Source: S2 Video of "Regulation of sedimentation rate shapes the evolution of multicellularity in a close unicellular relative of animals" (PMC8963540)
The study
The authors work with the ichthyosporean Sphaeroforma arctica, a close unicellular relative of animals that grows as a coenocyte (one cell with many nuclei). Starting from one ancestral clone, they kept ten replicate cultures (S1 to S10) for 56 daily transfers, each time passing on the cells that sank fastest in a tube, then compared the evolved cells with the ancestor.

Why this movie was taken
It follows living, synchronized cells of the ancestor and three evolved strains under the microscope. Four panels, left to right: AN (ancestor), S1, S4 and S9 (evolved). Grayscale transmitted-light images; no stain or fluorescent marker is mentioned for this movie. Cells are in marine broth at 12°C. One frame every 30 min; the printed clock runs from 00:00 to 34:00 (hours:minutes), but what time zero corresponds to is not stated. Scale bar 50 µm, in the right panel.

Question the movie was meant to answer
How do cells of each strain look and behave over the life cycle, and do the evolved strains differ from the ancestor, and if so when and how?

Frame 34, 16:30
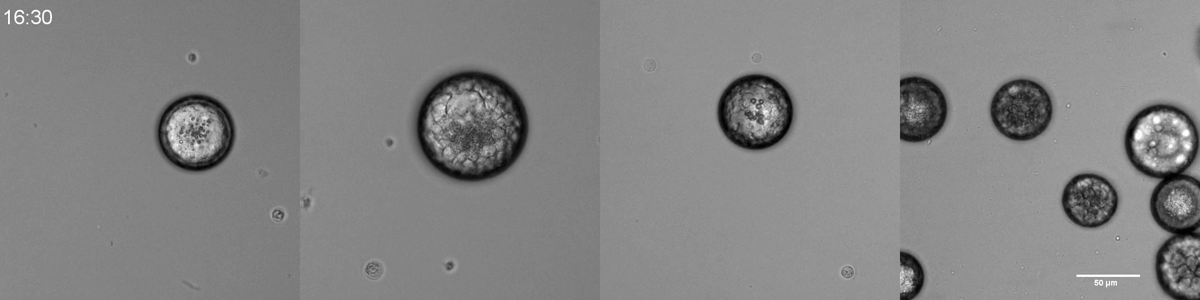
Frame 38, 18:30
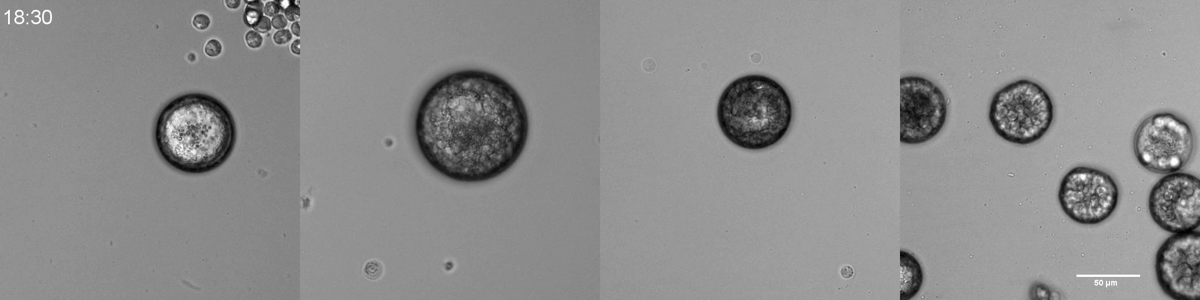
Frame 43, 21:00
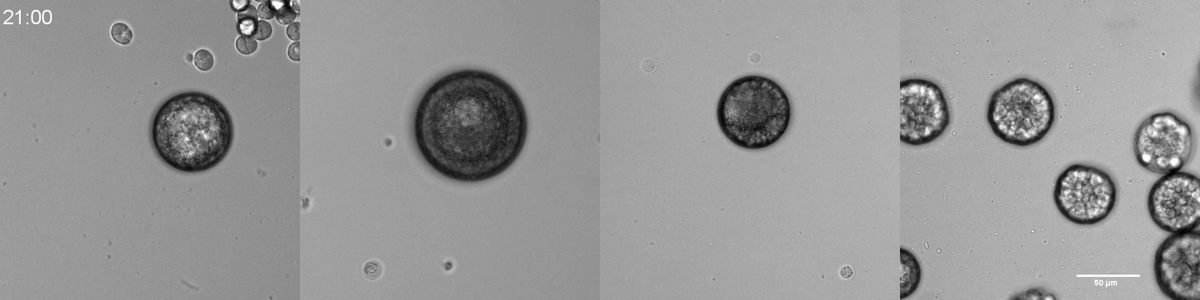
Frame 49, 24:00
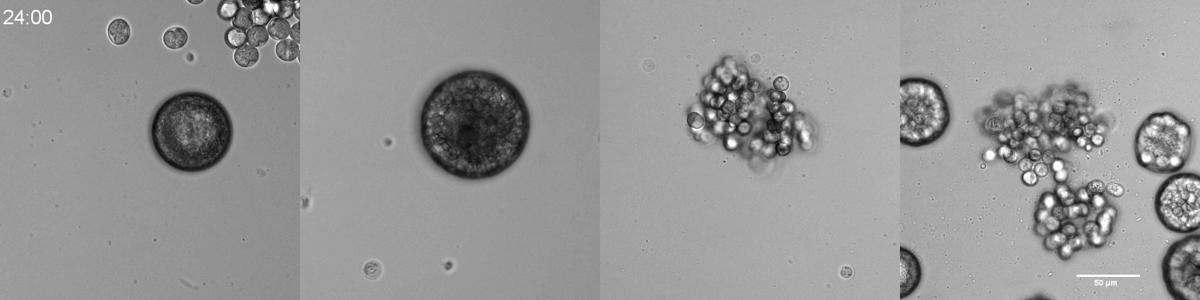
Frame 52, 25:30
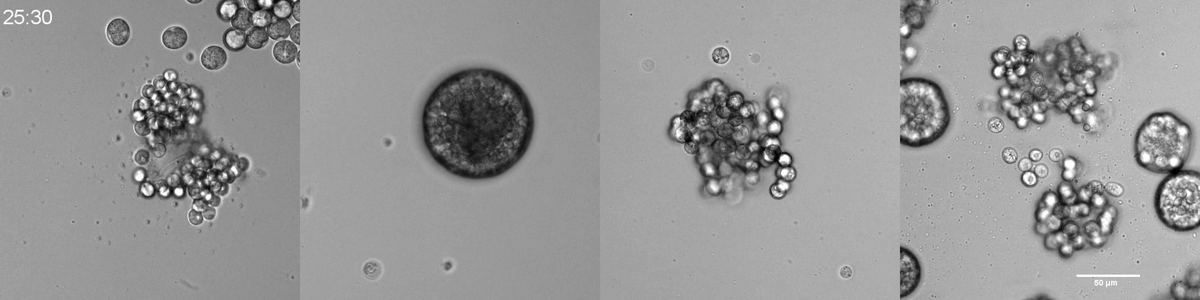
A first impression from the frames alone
Release times bunch together although flip times are spread widely. Seen, from the times in my notes: flips of cells later seen to release span about 13:00 to 24:30, but their releases fall between about 21:30 and 27:00 in all four strains. In three S9 cells the earlier flip has the longer wait: 13:00 to 25:00, 15:30 to 23:30 and 16:30 to 21:30. The ancestor flips late and waits only about 1 h. The summary read the wait as variable. Inference: release may be gated by something other than time since the flip, such as a clock running from inoculation, a shared change in medium or temperature, or a factor from nearby hatching cells. Limits: few cells, panels may not share one time zero, unseen ancestral and S9 cells released before about 17:30, and some S9 cells never open.

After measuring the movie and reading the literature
Apparent shared release time comes from pooling strains
In this movie of single-celled relatives of animals, seven mother cells seem to release their daughters at about the same time however early they had rearranged inside, but this closeness comes from pooling four strains and leaving out cells that opened early or never, and it is not seen within the one strain that could be tested or in a second movie.

What could not be done comes first: only S9 has more than one scorable cell here, and the authors' per-cell data were out of reach, so flip and release could not be paired in large numbers.

A Sphaeroforma coenocyte grows, carves itself into cells, rearranges abruptly (the flip) and later bursts to release daughters. The first reader saw that flips span half a day while bursts lie close together, and suggested that bursting is triggered by something other than time since the flip.

The individual times hold. Seven of seven scored coenocytes flip between 13:00 and 24:30 and burst between 21:30 and 27:00, with waits of 1-12 h. Pooled, bursts are less scattered than flips (SD 1.8 against 4.1 h, p=0.086). The panels share a time zero: Fig 3A prints the same cells at movie clock plus 30 h.

The pattern is absent within the one strain that can be tested. Among four S9 cells bursts are no tighter than flips (SD 2.3 against 1.9 h, r=0.06); three follow the 'earlier flip, longer wait' order, and the fourth flips last and bursts last. S9 daughters are already loose at 17:00, three S9 cells stay closed at 34:00, and ancestral daughters appear 7-8 h before the scored ancestor bursts.

It does not repeat. In S3 Video two S9 cells flip 9 h apart and burst 9 h apart; four cells wait 2.25-3.5 h, though one early cell carries the correlation. In S4 Video, five S. nootkatensis cells burst with more scatter than they flip (SD 4.7 against 3.3 h), late flippers bursting late.

The authors' larger counts point the same way. Adding S3D medians, flips span 8.8 h across strains and releases 7.3 h; in the ancestor post-flip time varies too little to cancel the spread of flips. For S9 and S4 those boxes leave room for compensation, and here 4 of 24 shuffles of S9 waits are as tight as seen, so S9 is not settled.

What is real is modest and in print: evolved strains flip earlier, S1 and S9 take longer to release, and a variable post-flip phase, asynchronous release and an unopened flipped cell were described in 2019. The bunching is best read as single cells of different strains pooled with long-waiting S9 cells, minus early and unopened ones. What sets the wait after flip was not tested.

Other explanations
1) Clock from inoculation. Against: two S9 cells in one S3 Video field release 9 h apart; the small AN post-flip spread; asynchronous release in 2019. Not excluded for S9 by S3D. ~5%.
2) Factor from hatching neighbours or changing medium. Against: 2 S9 cells (one aberrant) remain closed beside hatched clumps for about 10 h; the S4 cell opens with no released clump in view; burst timing is independent of culture dilution in PMC6013282. Not tested by conditioned medium. ~3%.
3) Shared temperature or handling jolt. Against: releases spread over 5.5 h; temperature controlled. ~1%.
4) Panels not sharing time zero. Rejected: Fig 3A starts each panel at 30 h and gives flips at 54:30, 52:30, 50:30, 46:30, movie clock + 30 h.
5) Strain-specific slow opening after flip, without any selection of cells. The authors report longer post-flip times in S1 and S9; this is one part of the best explanation. Alone ~6%.

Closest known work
Nearest: PMC6855841 (Dudin 2019 eLife, opened): wild-type S. arctica, defines flip, reports a less variable pre-flip and a variable post-flip phase, asynchronous release from 54 h, and one cell that flips without releasing. Same: variable wait, unopened cells. Different: no evolved strains. Nothing is left as new except an untested possibility in S9.
PMC8963540 (source, opened): same strains; earlier flip and, in S1 and S9, longer post-flip time; no claim of shared release.
PMC6013282 (opened): nuclear cycle timer; burst timing independent of initial dilution; flip not scored.
PMC13710129 (opened): microtubule loss lengthens cellularization and delays release.
Searches gave nothing closer.

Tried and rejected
Intensity and frame-difference traces: releases spike, flips are too gradual, so both were scored by eye. Variance, correlation and shuffle tests: no bunching within S9, with 4 of 24 shuffles as tight. Unequal time zero rejected from Fig 3A. S3D sums. S4 Video scored cell by cell, 8 cells with both events; the movie ends before the slowest open, which biases late waits short and still gives no bunching. First draft gave S3 Video waits as 2.25-3 h; an earlier AN flip scoring makes it 2.25-3.5 h.

